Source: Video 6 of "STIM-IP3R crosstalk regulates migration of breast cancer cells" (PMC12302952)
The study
The authors use CRISPR/Cas9 to delete the endoplasmic reticulum calcium sensors STIM1, STIM2 or both in human breast cancer cells, and test what this does to cell migration and to calcium release through IP3 receptors.

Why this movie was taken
It is one of a set comparing wild-type, STIM1-knockout, STIM2-knockout and double-knockout cells. This one shows the STIM1 knockout in LM2-4, a highly metastatic lung derivative of MDA-MB-231. Cells carry Cal-520 (calcium indicator; grey, brighter when calcium rises), caged IP3, and EGTA, a calcium buffer that limits spread between release sites. The bath contains only 70 µM calcium, to avoid store-operated entry. A 1-s pulse of 405-nm light at 10 s (frame 500) releases the IP3. Single panel, TIRF microscopy (signal from near the coverslip), 50 frames per second, about 70 s; the file contains many repeated frames. Field 53 × 44 µm (220 nm per pixel). The grey bar gives intensity, 100–350.

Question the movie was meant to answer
Does calcium change after IP3 is released in a cell lacking STIM1, and if so when, where and over how much of the cell?

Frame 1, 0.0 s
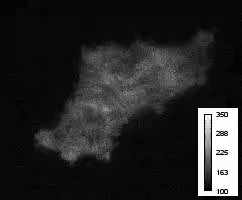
A single metastatic breast cancer cell without STIM1 sits at rest before stimulation, its calcium store not yet challenged. SERCA pumps normally load the endoplasmic reticulum with calcium while plasma-membrane pumps help keep the cytosol near 100 nM. IP3 receptors, clustered in the ER membrane, open when they bind IP3 and calcium together. Calcium from one open channel can recruit its neighbours into a local puff, and puffs can merge into a cell-wide wave. STIM1 senses falling ER calcium and opens Orai channels to refill the store. With STIM1 deleted and little calcium in the bath, any rise after the flash at 10 s should come mainly from the store. The experiment therefore asks whether IP3 receptors still release calcium without STIM1, while EGTA intercepts calcium diffusing between clusters.

Cal-520 is dim across the whole spread footprint and its short protrusions, in the lower part of the intensity scale, with no discrete flare, which fits low resting calcium. The mild patchiness, including a slightly brighter streak near a darker rounded area, probably reflects uneven dye, organelles or closeness to the coverslip in TIRF; one frame cannot exclude a small local calcium difference.

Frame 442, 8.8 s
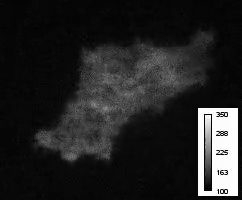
The STIM1-null cell stays at rest just before the flash: Cal-520 remains low across the whole footprint, with no lasting rise, no spreading front and no clear puff in the moments sampled. This suggests that IP3 is still too scarce to open receptor clusters often, and that leak from the ER is being matched by SERCA and plasma-membrane pumps. Losing STIM1 therefore does not by itself leave this cell visibly oscillating over these nine seconds, although puffs lasting only tens to hundreds of milliseconds could fall between the samples.

The brighter streak beside the rounded dark area keeps its place throughout, which supports the earlier reading of a fixed feature, such as dye held in an organelle or membrane lying close to the glass, rather than a calcium release event. The outline and protrusions also hold, so the cell is not migrating measurably on this timescale. This steady level is the baseline for judging the response to IP3.

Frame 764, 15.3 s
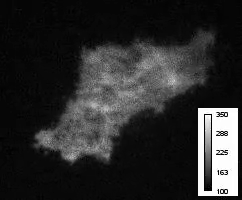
The STIM1-null cell now responds to IP3 in two ways at once: receptor clusters fire brief puffs while calcium climbs steadily in the whole cytosol. Cal-520 steps up by about a tenth within roughly 0.1 s of the flash, does not fall back when the 1-s pulse ends, and by 15.3 s is about 1.6 times its resting level, without a front crossing the cell. The first step could be partly an effect of the light, but the continuing climb cannot. With so little bath calcium and no STIM1, the source is probably the ER, so the store still holds releasable calcium.

Small puffs appear in the cell body from the first second after the flash. The largest so far, at 14.5 s, flares near the base of the long protrusion and is gone by the next moment sampled; at 15.3 s a spot about 2 µm wide flares 1–2 µm from it. Such brief, separate flashes fit single clusters of IP3 receptors opening together while EGTA limits spread to their neighbours. The streak beside the rounded dark area brightens only with the rest of the cell, so it still looks like a fixed feature.

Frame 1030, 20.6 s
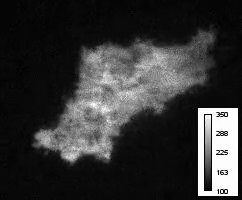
The STIM1-null cell keeps releasing calcium, and one site near the base of the long protrusion now fires again and again. Puffs flare there at 16.2, 18.0 and 18.8 s, raising Cal-520 locally by a third to a half, and most are gone within about a quarter of a second. Repeated firing at one spot fits an anchored cluster of IP3 receptors that opens, closes and recovers within a second or two; in HEK cells, puffs likewise recur at immobile sites (PMC5702060). A second site, about 15 µm away in the cell body, fires at 17.6 and 20.4 s, so release is not confined to one region.

Between puffs, Cal-520 climbs steadily over the whole footprint and reaches about twice its resting level by 20.6 s, with all regions rising nearly together and no front crossing the cell. Release and leak must therefore be outpacing SERCA, plasma-membrane pumps and EGTA nine seconds after the pulse ended, so IP3 probably persists. The puffs are too brief and local to account visibly for so even a rise, which suggests many receptors also contribute diffusely. The streak beside the rounded dark area brightens in place with the rest, so it still looks structural.

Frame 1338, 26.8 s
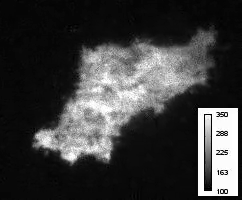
The STIM1-null cell still releases calcium faster than it can clear it, more than 15 s after the pulse, and does so both as puffs and as a diffuse rise. Cal-520 climbs at its earlier pace or slightly faster until about 22.5 s, slackens briefly between 23 and 25 s, then resumes to reach about 2.8 times rest by 26.8 s, in the body and protrusions together and with no travelling front. The pause is short and cell-wide, so it may be a momentary balance of release and uptake rather than one region stopping; the frames do not show its cause.

The site near the base of the long protrusion fires twice more, at 22.2 and 22.6 s. Weaker puffs then appear 2–3 µm from it, at 24.1 and 25.7 s, and the cell-body site fires at 24.5 s. Activity thus seems to pass among neighbouring clusters, perhaps because the most active one has emptied its local store or become inhibited, though chance could do the same. The mid-cell band brightens only in step with the rest of the cell, as a fixed feature would.

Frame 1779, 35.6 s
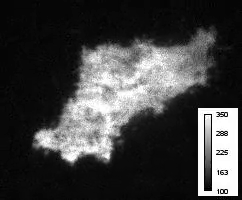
The STIM1-null cell is approaching a plateau: calcium release and removal come into near balance 25 s after the pulse. Cal-520 still gains about a tenth, but ever more slowly, and is roughly three times its resting level by 35.6 s. The likely reasons are that a draining ER drives less calcium out, high cytosolic calcium inhibits IP3 receptors, and SERCA and plasma-membrane pumps work faster as calcium rises. Only a few of the brightest spots reach the top of the display range, so the slowing is real.

Puffs become fewer and weaker as the plateau nears. A handful of small ones still flicker in the cell body and the protrusion, but the site that dominated near the protrusion's base is silent, while the whole footprint stays elevated together. In HEK cells, puffs end before the global peak as ER calcium falls, while diffuse release continues (PMC7253181); this cell may be making a similar but incomplete shift. The brighter background hides some small puffs, but probably not all of the loss. The mid-cell band and the streak hold their places as fixed features.

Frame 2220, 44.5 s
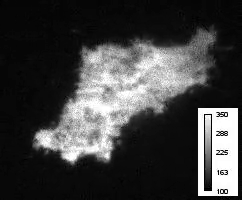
The STIM1-null cell has settled into a plateau: calcium entering and leaving the cytosol stay in balance more than 30 s after the IP3 pulse. Cal-520 peaks near 37 s at about three times rest, holds within a percent or so, and only begins to slip by 44.5 s.

A plateau this long suggests that IP3 receptors are still leaking calcium while SERCA recaptures much of it, and that plasma-membrane pumps export it only slowly. Calcium coming back off EGTA could also slow any fall. Without STIM1 and with only 70 µM calcium outside, entry is probably small, but STIM2 remains and could open some Orai channels, so it is not excluded.

Release is not wholly diffuse. Small, brief puffs still flicker 2–4 µm from the earlier dominant site, toward and within the long protrusion, for example at 37.9, 43.3 and 44.2 s, and another appears in the short protrusion at the opposite end of the cell. Some receptor clusters therefore can still open together, which argues that IP3 and releasable ER calcium both persist. No wave grows from them, as expected if EGTA keeps clusters apart.

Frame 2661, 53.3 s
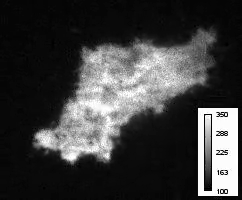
The STIM1-null cell has begun to recover: calcium removal now slightly outpaces release, about 40 s after the IP3 pulse. Cal-520 drifts down by about 6% through 53.3 s, across the body and protrusions together, yet stays far above rest. Fewer IP3 receptors may be open, because IP3 is slowly lost or because a partly drained store, poorly replenished from the bath, has less calcium to give; meanwhile SERCA returns calcium to the ER and plasma-membrane pumps export some of it. These frames cannot separate those causes.

The even, slow fall suggests clearance throughout the cytosol rather than one region shutting down first, and calcium coming off EGTA may slow it. Dye bleaching could add a little, since Cal-520 also slipped by 1–2% in the nine seconds before the flash. A few small, brief puffs still appear in the long protrusion and mid-cell, so receptor clusters have not fallen silent, but none starts a wave. The mid-cell band and bright streak keep their places.

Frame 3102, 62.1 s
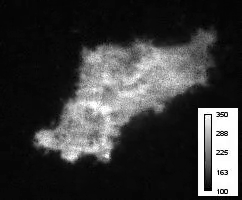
The STIM1-null cell continues its slow recovery, but near the end of this stretch the fall stops and one release site becomes active again. Cal-520 drops by about 8% between 53.3 and 61 s across the body and protrusions together, then levels off at about 2.6 times rest, having lost roughly a fifth of its rise. So slow a fall suggests that some receptors still leak calcium against SERCA and the plasma-membrane pumps. The caged IP3 analogue commonly used in such experiments is broken down slowly and stays elevated for minutes (PMC7253181), so if it was used here, IP3 may persist and a draining store may matter more.

From about 60 s a spot in the long protrusion, some 3 µm from the site that dominated the early rise, begins to flicker, with Cal-520 swinging up and down from one moment to the next. This probably means that one cluster of IP3 receptors is opening repeatedly, or that a few close neighbours are. It affects only a few micrometres, so it cannot by itself halt the fall of the whole cell. The streak beside the rounded dark area dims in place with the shared calcium level.

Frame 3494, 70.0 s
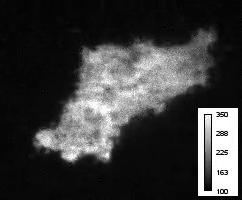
The STIM1-null cell is no longer recovering: release and removal are balanced again, a minute after the IP3 pulse. Cal-520 edges up by about 2% after 62 s and ends at roughly 2.7 times rest across the body and protrusions. Bleaching cannot cause an upward drift, so a residual ER leak, perhaps with some entry, must match SERCA and plasma-membrane pumps.

Punctate release also persists. The spot in the long protrusion keeps flickering to the end, and the tip of the short protrusion at the opposite end flares at about 69.5 s. IP3 and releasable calcium therefore probably remain. Neither event starts a wave. The mid-cell band and streak stay fixed.

Over the whole movie, this cell shows that IP3 receptors can probably still release stored calcium without STIM1: the rise began within about 0.1 s of the flash, included puffs at several recurring sites, spread over the whole footprint and outlasted the pulse by almost a minute. Whether losing STIM1 weakens or strengthens release needs many cells compared with wild type, and STIM2, still present, could be supporting it.

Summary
In this STIM1-null breast cancer cell, IP3 receptors can probably empty stored ER calcium into the cytosol, while SERCA, plasma-membrane pumps and EGTA oppose the rise. Cal-520 stayed low, without puffs, until the flash at 10 s, so the resting cell kept leak and removal in balance. It stepped up by about a tenth within 0.1 s of the flash, then climbed smoothly in all regions together, reaching half its rise by about 20 s. Brief local puffs rode on this climb from the first second, at several sites. The most active, near the base of the long protrusion, fired repeatedly between 14.5 and 22.6 s.

The climb paused briefly at 23–25 s and slowed after about 27 s, without a travelling wave. Release and removal were balanced from about 35 to 43 s at roughly three times rest, while puffs grew fewer and weaker but did not stop. Calcium then fell slowly until about 61 s, losing about a fifth of its rise, and levelled off or edged up to the end. From 60 s one spot in the long protrusion flickered persistently. Lasting IP3, residual ER leak and calcium leaving EGTA could each explain why recovery stalled.

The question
Yes: calcium rises after IP3 release in this cell lacking STIM1. The rise begins within about 0.1 s of the flash, peaks near 37 s and outlasts the recording. It covers essentially the whole footprint, including the protrusions, with local puffs on top. The frames at 0.0, 15.3 and 35.6 s show rest, early response and plateau; those at 62.1 and 70.0 s show that recovery has stopped part-way.

The movie answers when, where and how much clearly for the membrane near the coverslip. The ER source is inferred from the low bath calcium, and the first step at the flash may be partly an effect of the light. Only a few of the brightest spots reach the display limit, so the peak is slightly underestimated but its timing is sound. The companion wild-type, STIM2-knockout and double-knockout LM2-4 movies also show a rise, of very different sizes, but one cell each cannot show whether STIM1 loss alters release.

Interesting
1. Strong puffs cluster in the climb and then give way to a smooth, lasting elevation. This could mean that release shifts from clustered to diffuse receptors; in HEK cells partial ER depletion ends puffs this way (PMC7253181). A bright background hides some small puffs, but not enough to explain the loss of strong ones. Fairly sure of the fading, moderately sure of the meaning. Test: follow ER calcium with a luminal sensor while analysing fluctuations in every raw frame.

2. One site near the protrusion's base dominates the early puffs, then falls nearly silent, while a spot about 3 µm away flickers for the last ten seconds. Local store depletion, inhibition by calcium or differences in cluster anchoring could cause the switch. Sure of the flicker, unsure of the cause. Test: image tagged IP3 receptors in the same cell, and repeat with an IP3-receptor-null control.

3. The cell keeps its outline and protrusions through nearly a minute of raised calcium. Myosin-driven retraction may need more calcium, more time or localized signals, or a signal that depends on STIM1. Fairly sure of the shape, very unsure of the meaning. Test: follow wild-type and knockout cells for longer with myosin and adhesion markers.

